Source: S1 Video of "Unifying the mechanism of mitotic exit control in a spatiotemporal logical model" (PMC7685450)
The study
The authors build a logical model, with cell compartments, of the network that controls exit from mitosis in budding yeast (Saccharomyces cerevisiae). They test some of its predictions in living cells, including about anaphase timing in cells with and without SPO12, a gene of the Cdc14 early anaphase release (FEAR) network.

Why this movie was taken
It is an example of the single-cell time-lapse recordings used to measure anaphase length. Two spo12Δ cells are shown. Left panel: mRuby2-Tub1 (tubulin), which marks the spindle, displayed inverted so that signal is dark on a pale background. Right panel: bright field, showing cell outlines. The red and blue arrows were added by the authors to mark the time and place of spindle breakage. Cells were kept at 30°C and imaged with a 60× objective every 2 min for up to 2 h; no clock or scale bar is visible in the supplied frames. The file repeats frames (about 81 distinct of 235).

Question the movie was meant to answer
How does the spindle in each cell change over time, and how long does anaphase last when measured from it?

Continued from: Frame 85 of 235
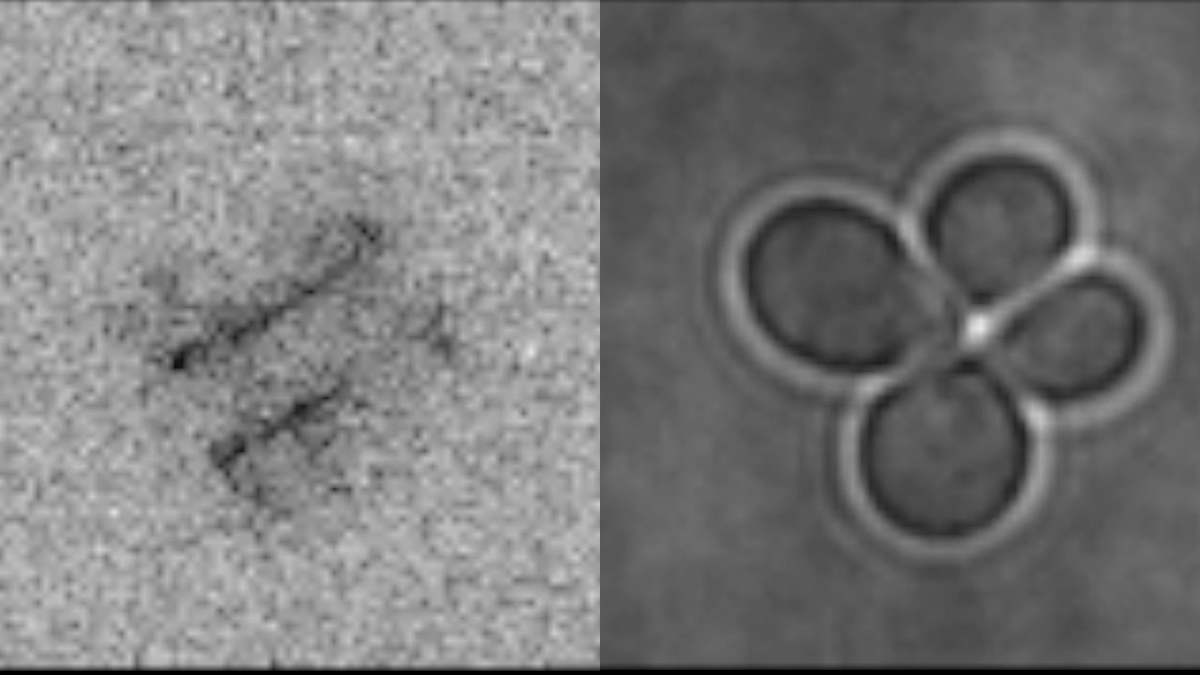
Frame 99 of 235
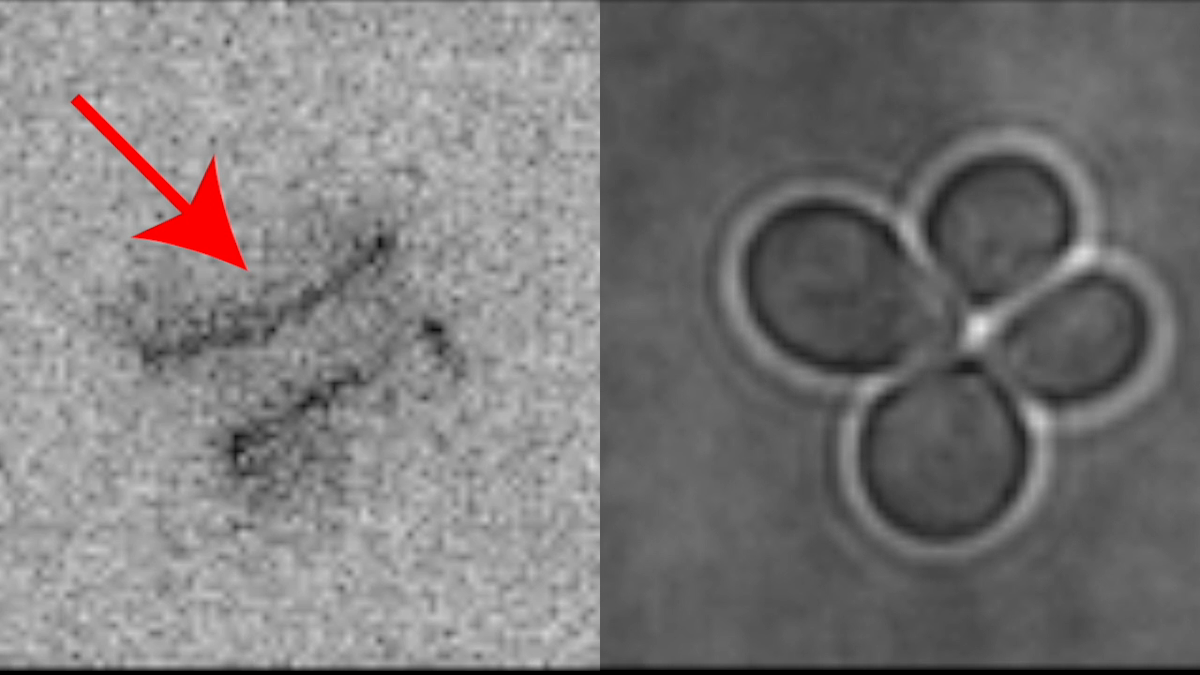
The upper cell is probably breaking its spindle, the point the authors mark with their arrow, while the lower cell still looks to be in late anaphase. Over probably two 2-min steps, the upper spindle first gains slightly more length, then its two halves settle at different angles, meeting in a kink at mid-spindle. No clean gap is resolved, and an earlier bend straightened again, so the kink alone is weak evidence. In other work, Cdc14 and APC/C-Cdh1 disable midzone crosslinkers and motors such as Ase1 and Cin8, while Kip3 and the Aurora B pathway promote disassembly. Exit without Spo12 would mean the mitotic exit network can suffice. By the authors' mark, anaphase lasted roughly 18 min, give or take a few.

The lower spindle briefly reappears as one continuous line into the bud, supporting my view that its earlier gap was not breakage. The gap then returns beside a denser bud pole, so defocus remains possible, and at roughly 16 min its clock runs on.

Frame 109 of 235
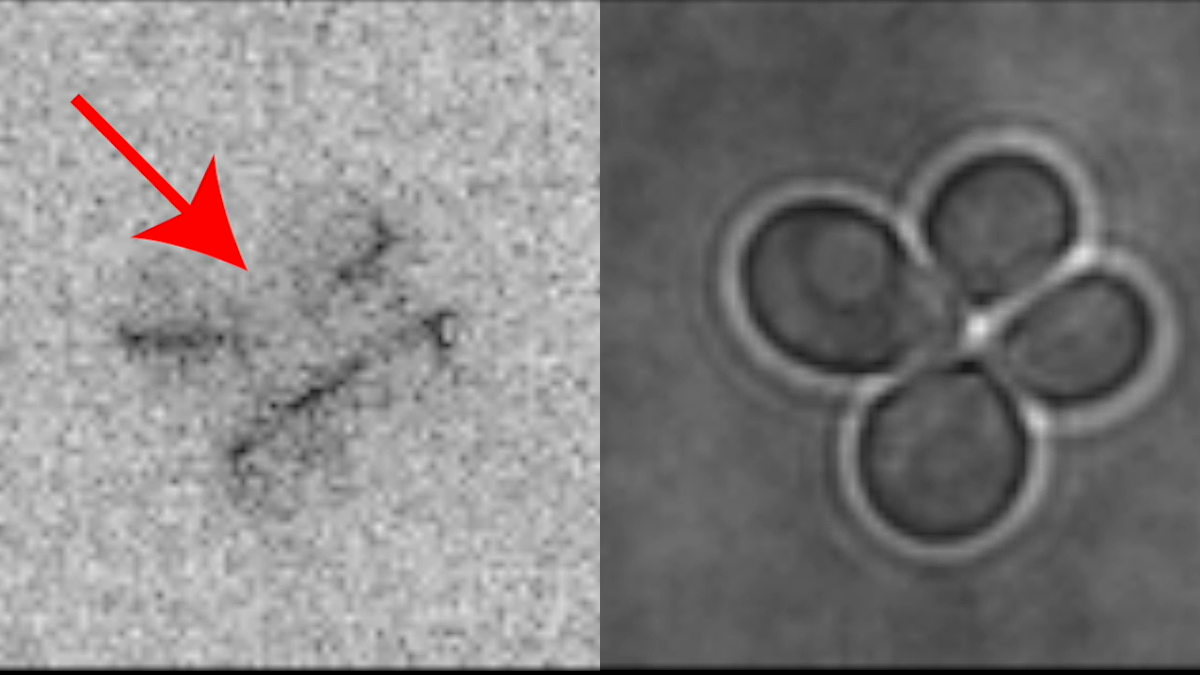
The upper cell has now broken its spindle, which turns the tentative kink of my last note into a convincing mid-spindle disassembly. The Tub1 line first thins and fades in the middle while still almost traceable. In the next step it opens into a gap around the neck, and the two halves no longer share an axis: the mother half has swung and the bud half is short. The outer ends stay far apart, so the halves are probably losing tubulin from their inner plus ends rather than pulling the poles together, as expected when midzone crosslinking fails and microtubules depolymerize at mitotic exit. The clean gap comes two steps after the authors' mark first appeared, giving roughly 18-22 min for anaphase.

The lower spindle again shows faint continuity across its gap to the hooked bud end. True breakage would not be expected to rejoin this way, so this midzone was probably dim or out of focus, and its clock continues at roughly 20 min.

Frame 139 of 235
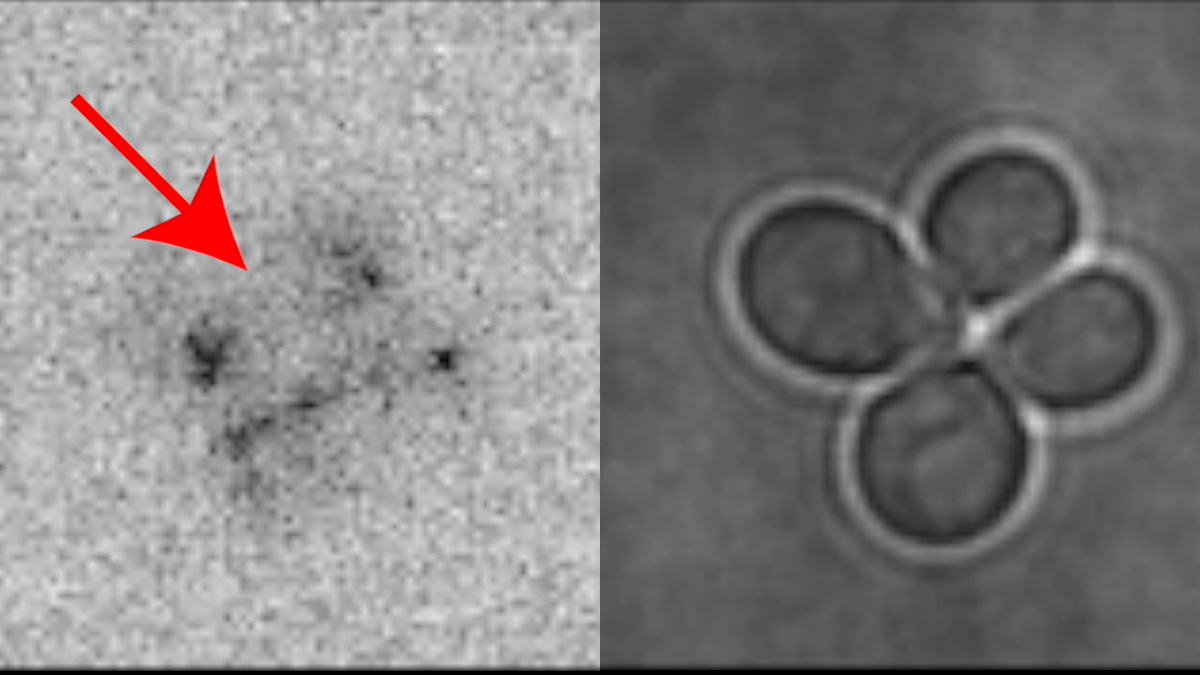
The upper cell has finished taking its spindle apart, while the lower cell still holds a weakening anaphase spindle. Over probably five 2-min steps, the two halves of the upper spindle shorten into separate compact Tub1 foci, one in the mother and one in the bud, and never reconnect. This confirms breakage: midzone microtubules have probably depolymerized back toward the poles, leaving short microtubules around each one. The mother focus moves inward from the far end, as expected once the spindle no longer pushes it outward and the daughter nucleus can round up.

The lower spindle first stays traceable across the neck, then bows. Its bud end condenses into a spot, and the connection thins, partly returns, and becomes faint and patchy. The midzone may be starting to fail, but its earlier gaps also came and went, and the authors' second arrow is not yet shown. With its clock at roughly 30 min, this cell is exiting mitosis later than its neighbour despite sharing the spo12Δ genotype.

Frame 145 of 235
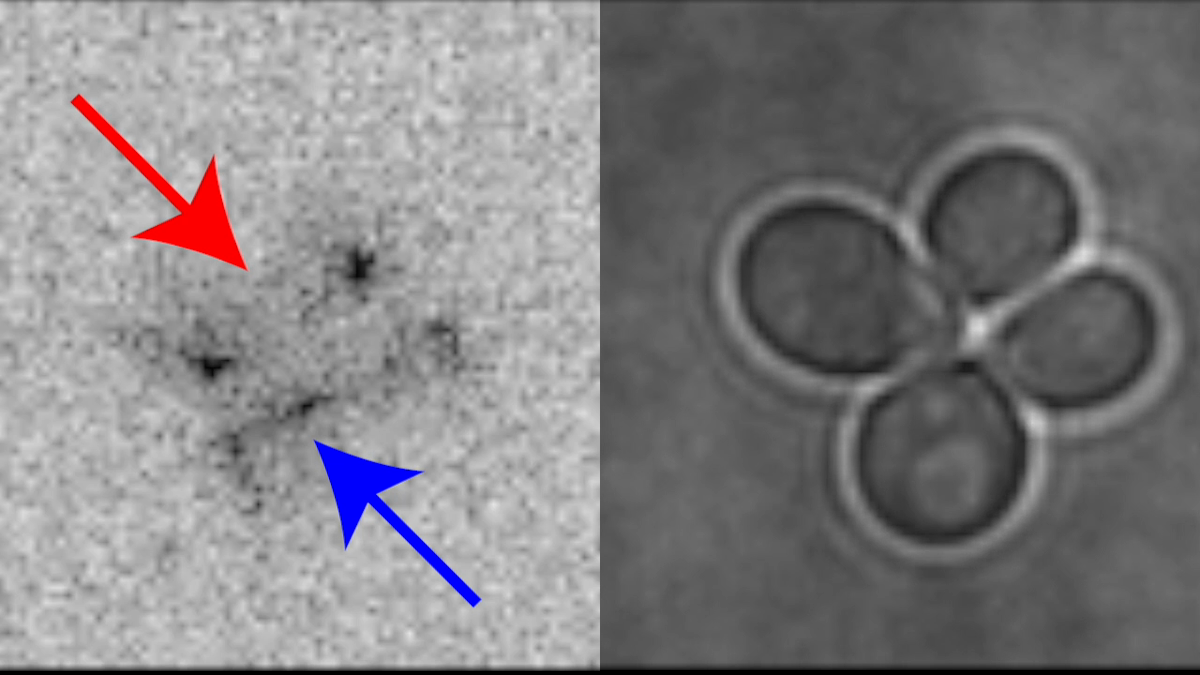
The lower cell is probably now breaking its spindle, and the authors stop its clock here by adding their second arrow to the same tubulin image that I called faint and patchy. That makes midzone failure likelier than a spindle out of focus. In the single step that follows, the mother-side Tub1 draws into one firmer bar that fades toward the bud, while the bud spot spreads into a faint hook. Only grainy tubulin lies between them, so a clean gap is still unresolved, and the next images should show whether the halves retract as the upper cell's did. The dim tail at the mother-side pole is probably still astral.

The upper cell's two foci stay apart and only change shape, consistent with small microtubule arrays remodelling around separated poles after exit.

By the authors' marks, anaphase lasted roughly 30 min here, against about 18 min above. Such variation between two spo12Δ cells means the effect of the deletion needs many cells and a SPO12 comparison.

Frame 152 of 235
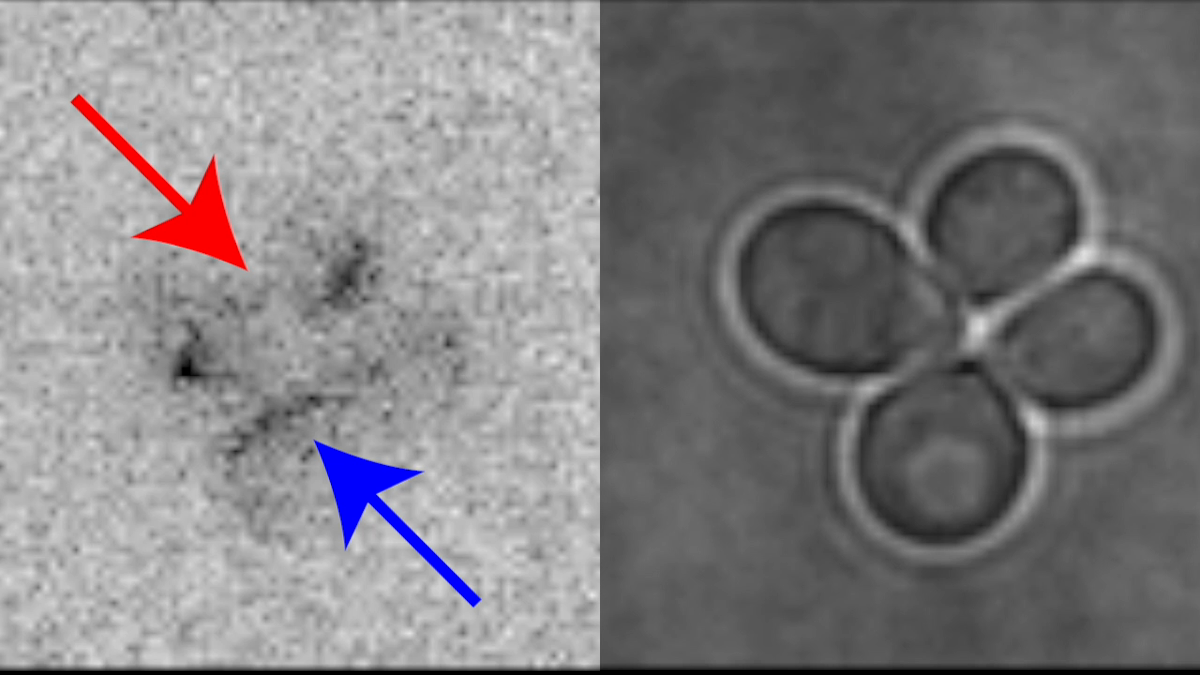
The lower cell is probably continuing to take its spindle apart, though more slowly or less visibly than its neighbour did. Over a single 2-min step, its mother-side Tub1 bar loosens into a fainter, uneven streak, so the firmness I noted last time did not last. The bud hook fades to a small speck, and no clear line joins them across the neck, although a weak excess of tubulin still follows that path. That agrees with the authors' breakage mark without proving that every midzone microtubule has gone, since this connection had earlier come and gone. The streak has not yet retracted into a focus, and loss of focus or bleaching could also dim the bud half. The tail at the mother-side pole has mostly faded, as expected of a dynamic astral microtubule.

In the upper cell, the mother focus shifts slightly away from the bud and grows short spurs, while the bud focus spreads into a stubby bar. These are probably cytoplasmic microtubules growing and shrinking from the two separated poles after exit, moving the nuclei slightly. Neither measured anaphase length changes.

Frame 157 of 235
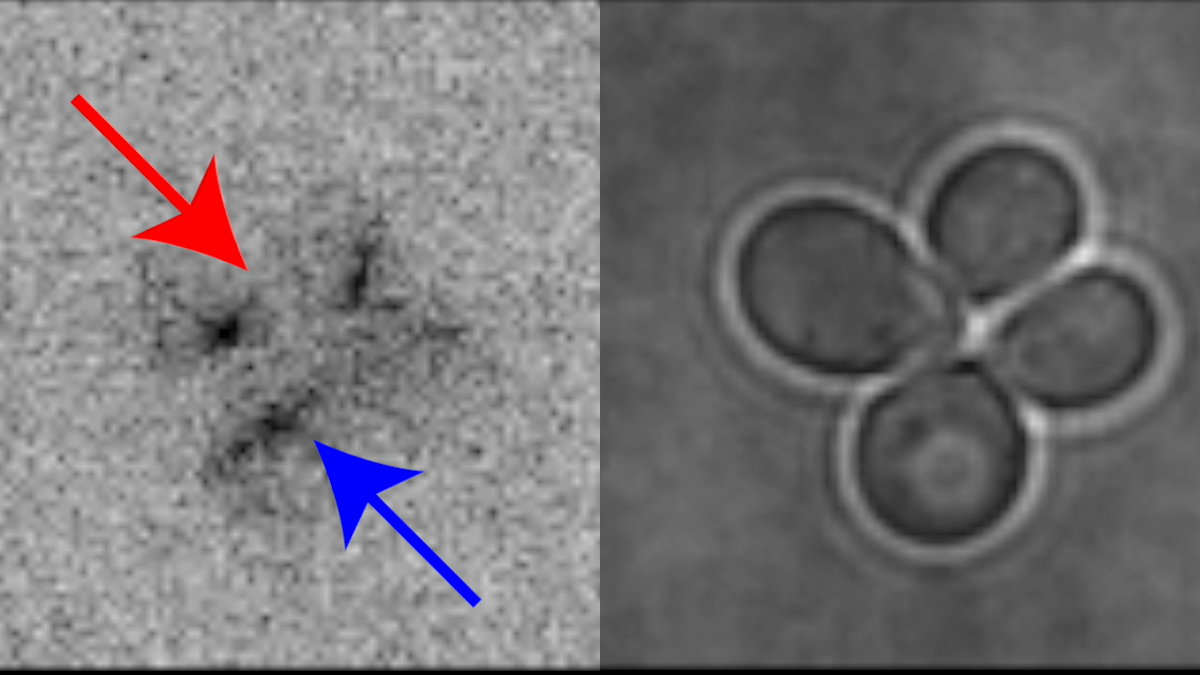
The lower cell appears to be gathering the tubulin of its broken spindle, although it has not yet formed the compact foci seen in its neighbour. Its mother-side streak keeps about the same length and angle, but Tub1 is now densest near the middle, with weaker arms on both sides. Probably the spindle pole has moved inward, carrying short cytoplasmic microtubules, while the remaining spindle half depolymerizes; a focus change could also thicken the streak. The bud speck becomes a short bar, perhaps microtubules growing from the other pole. Only diffuse tubulin lies between them, and since display contrast also changed, I would not read that haze as a rebuilt midzone.

In the upper cell, the mother focus moves roughly a quarter of a cell diameter back toward the neck, reversing its last shift, and the bud bar narrows and lengthens slightly. This fits cytoplasmic microtubules repositioning separate nuclei after exit. Neither anaphase length changes.

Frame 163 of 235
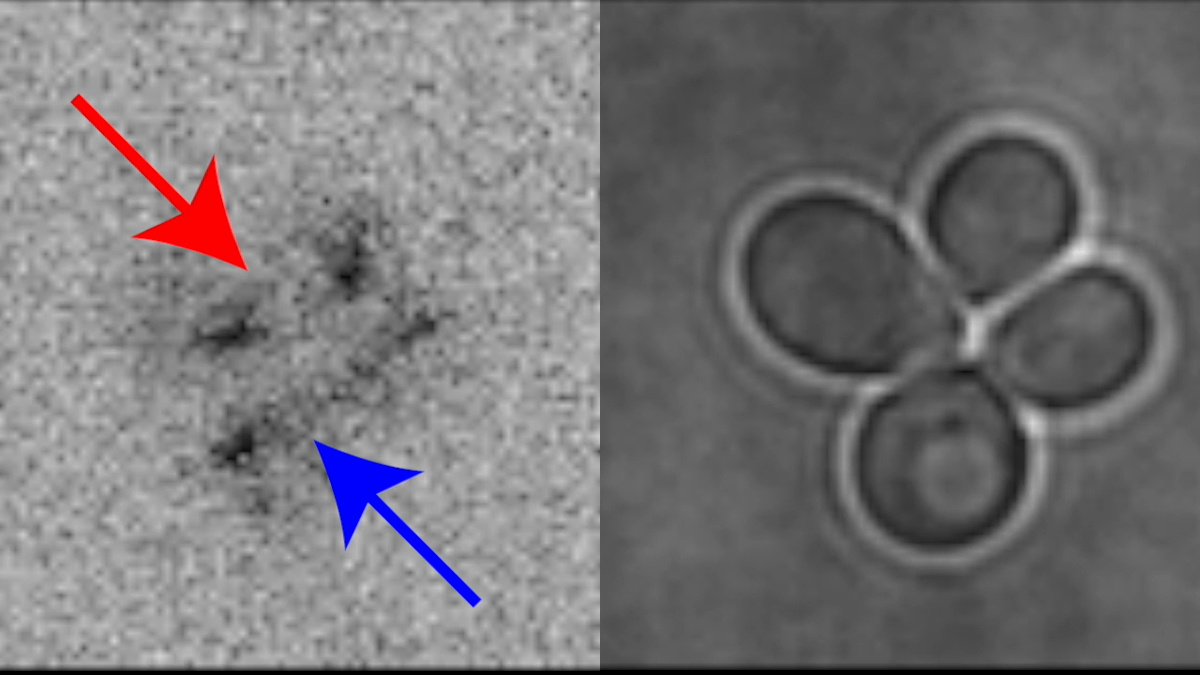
The upper cell and its bud probably separate in this step, while the lower cell shows that its spindle did not come apart simply. In bright field, the upper bud jumps outward against its mother in one 2-min step, after only a slow drift, and a brighter boundary replaces the blurred neck between them. Such a sudden hinge movement, about 22 min after the marked breakage, fits hydrolysis of a finished septum, which in other work follows spindle disassembly and ring constriction (PMC4957831, PMC4884668). No septum marker shows it directly. The upper cell's two Tub1 arrays change shape but stay apart.

In the lower cell, the mother-side streak collapses to a dense spot near the far end, so the pole had not moved inward as I suggested. A smaller spot marks the bud, and a faint, beaded trail still runs between them across the neck. The trail could be a few last midzone microtubules, or microtubules growing from each separated pole. If the midzone survived, anaphase would be roughly 10 min longer than the authors' mark indicates. I would keep their 30 min, with less confidence.

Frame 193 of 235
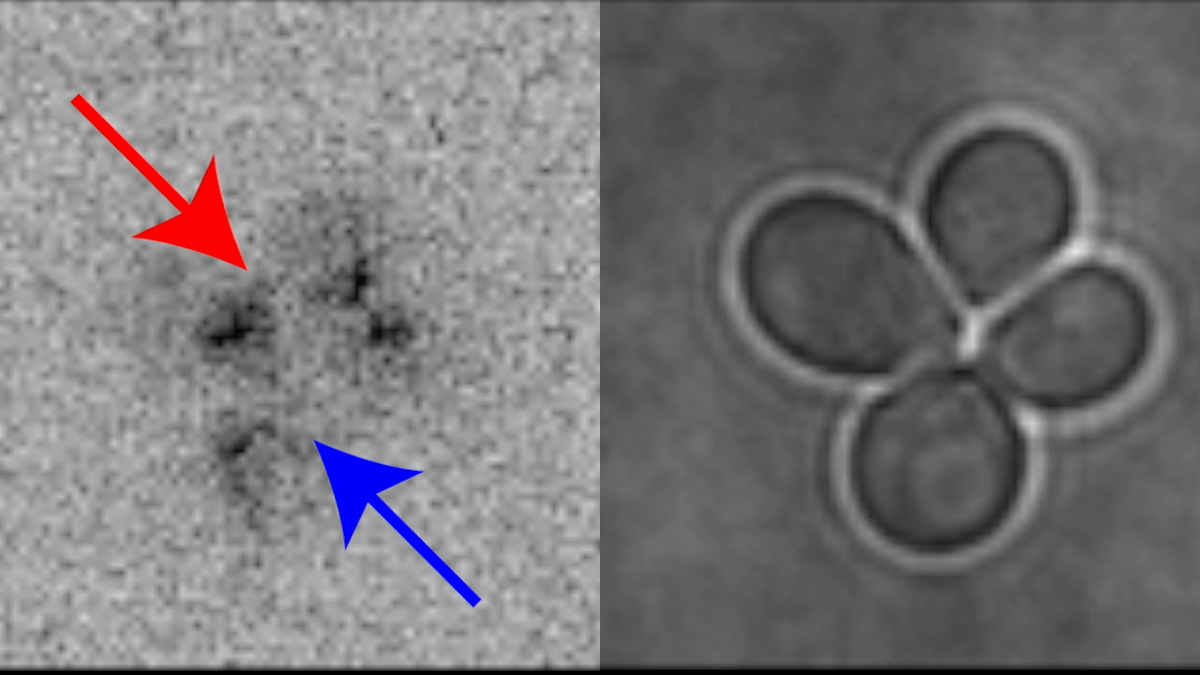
The lower cell has now completely separated its spindle poles, so both cells look past mitotic exit. The faint trail across its neck is gone by the first of five 2-min steps and never returns. Tub1 instead holds a compact focus in the bud and a ragged patch with short arms in the mother. If the trail was a last midzone remnant, anaphase ended at most about 40 min after onset; if it was microtubules growing from separated poles, the authors' 30 min stands. Disappearing for good together with the mother-side streak is what final disassembly would look like, so I cannot exclude the later time.

The upper mother and bud settle into separate outlines: the bud moves a little further outward, then stops, and a bright boundary sharpens along their whole contact, as expected after septum cleavage. The lower pair shows no such boundary yet.

All four compartments hold small Tub1 arrays that brighten, dim and change shape from step to step without joining, as expected of cytoplasmic microtubules turning over at single poles. No new bud is visible, which fits G1.

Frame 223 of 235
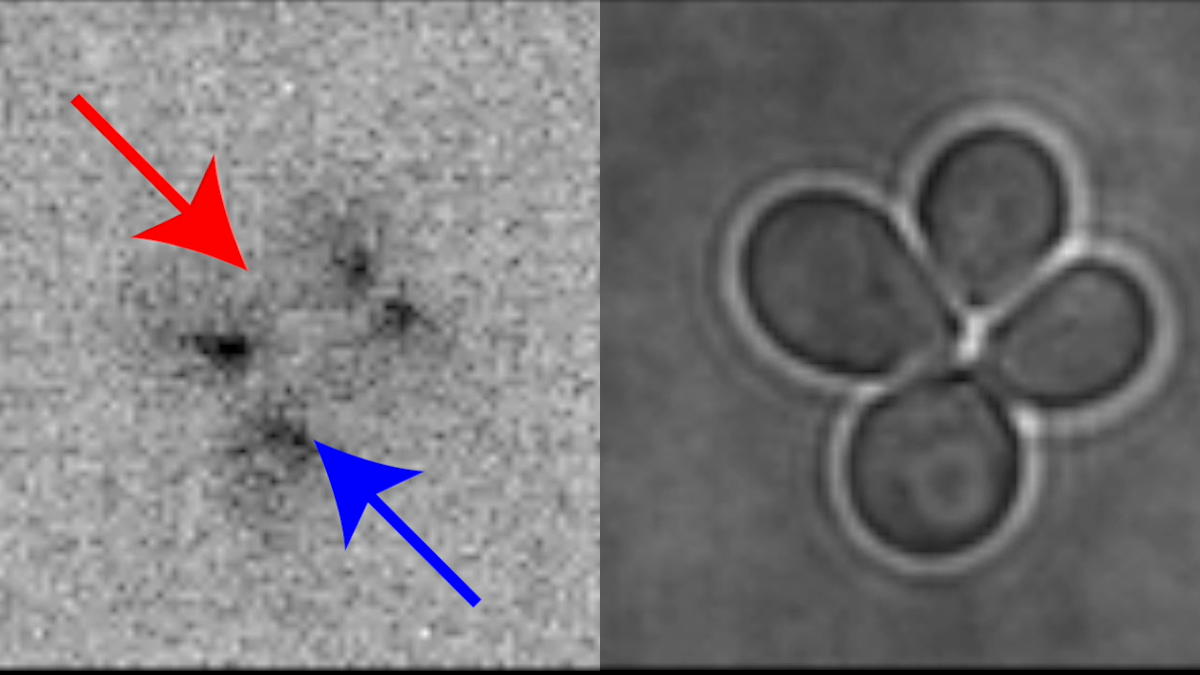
Both cells remain past mitotic exit, each with one small microtubule array per mother and bud and no spindle rejoining them. Over probably five 2-min steps, neither neck regains a Tub1 line, so the measured anaphase lengths stand.

The clearest movement is in the lower mother. Its Tub1 array condenses on the neck side, sinks deeper into the cell, then moves back toward the neck by about a third of a cell diameter in one step while becoming more diffuse. Cytoplasmic microtubules pushing on, or captured at, the cortex probably swing the pole and its nucleus this way, although defocus could add to the blur. The upper mother's array alternates between a compact focus and a short bar, without progressive lengthening that would suggest a new spindle.

The upper bud's focus moves away from the neck and only partly returns, so the neckward shift in my last note was probably wandering. Neither mother shows a new bud, roughly 40 min after the upper cell's marked breakage. A prolonged G1 or a bud hidden out of focus could explain this.

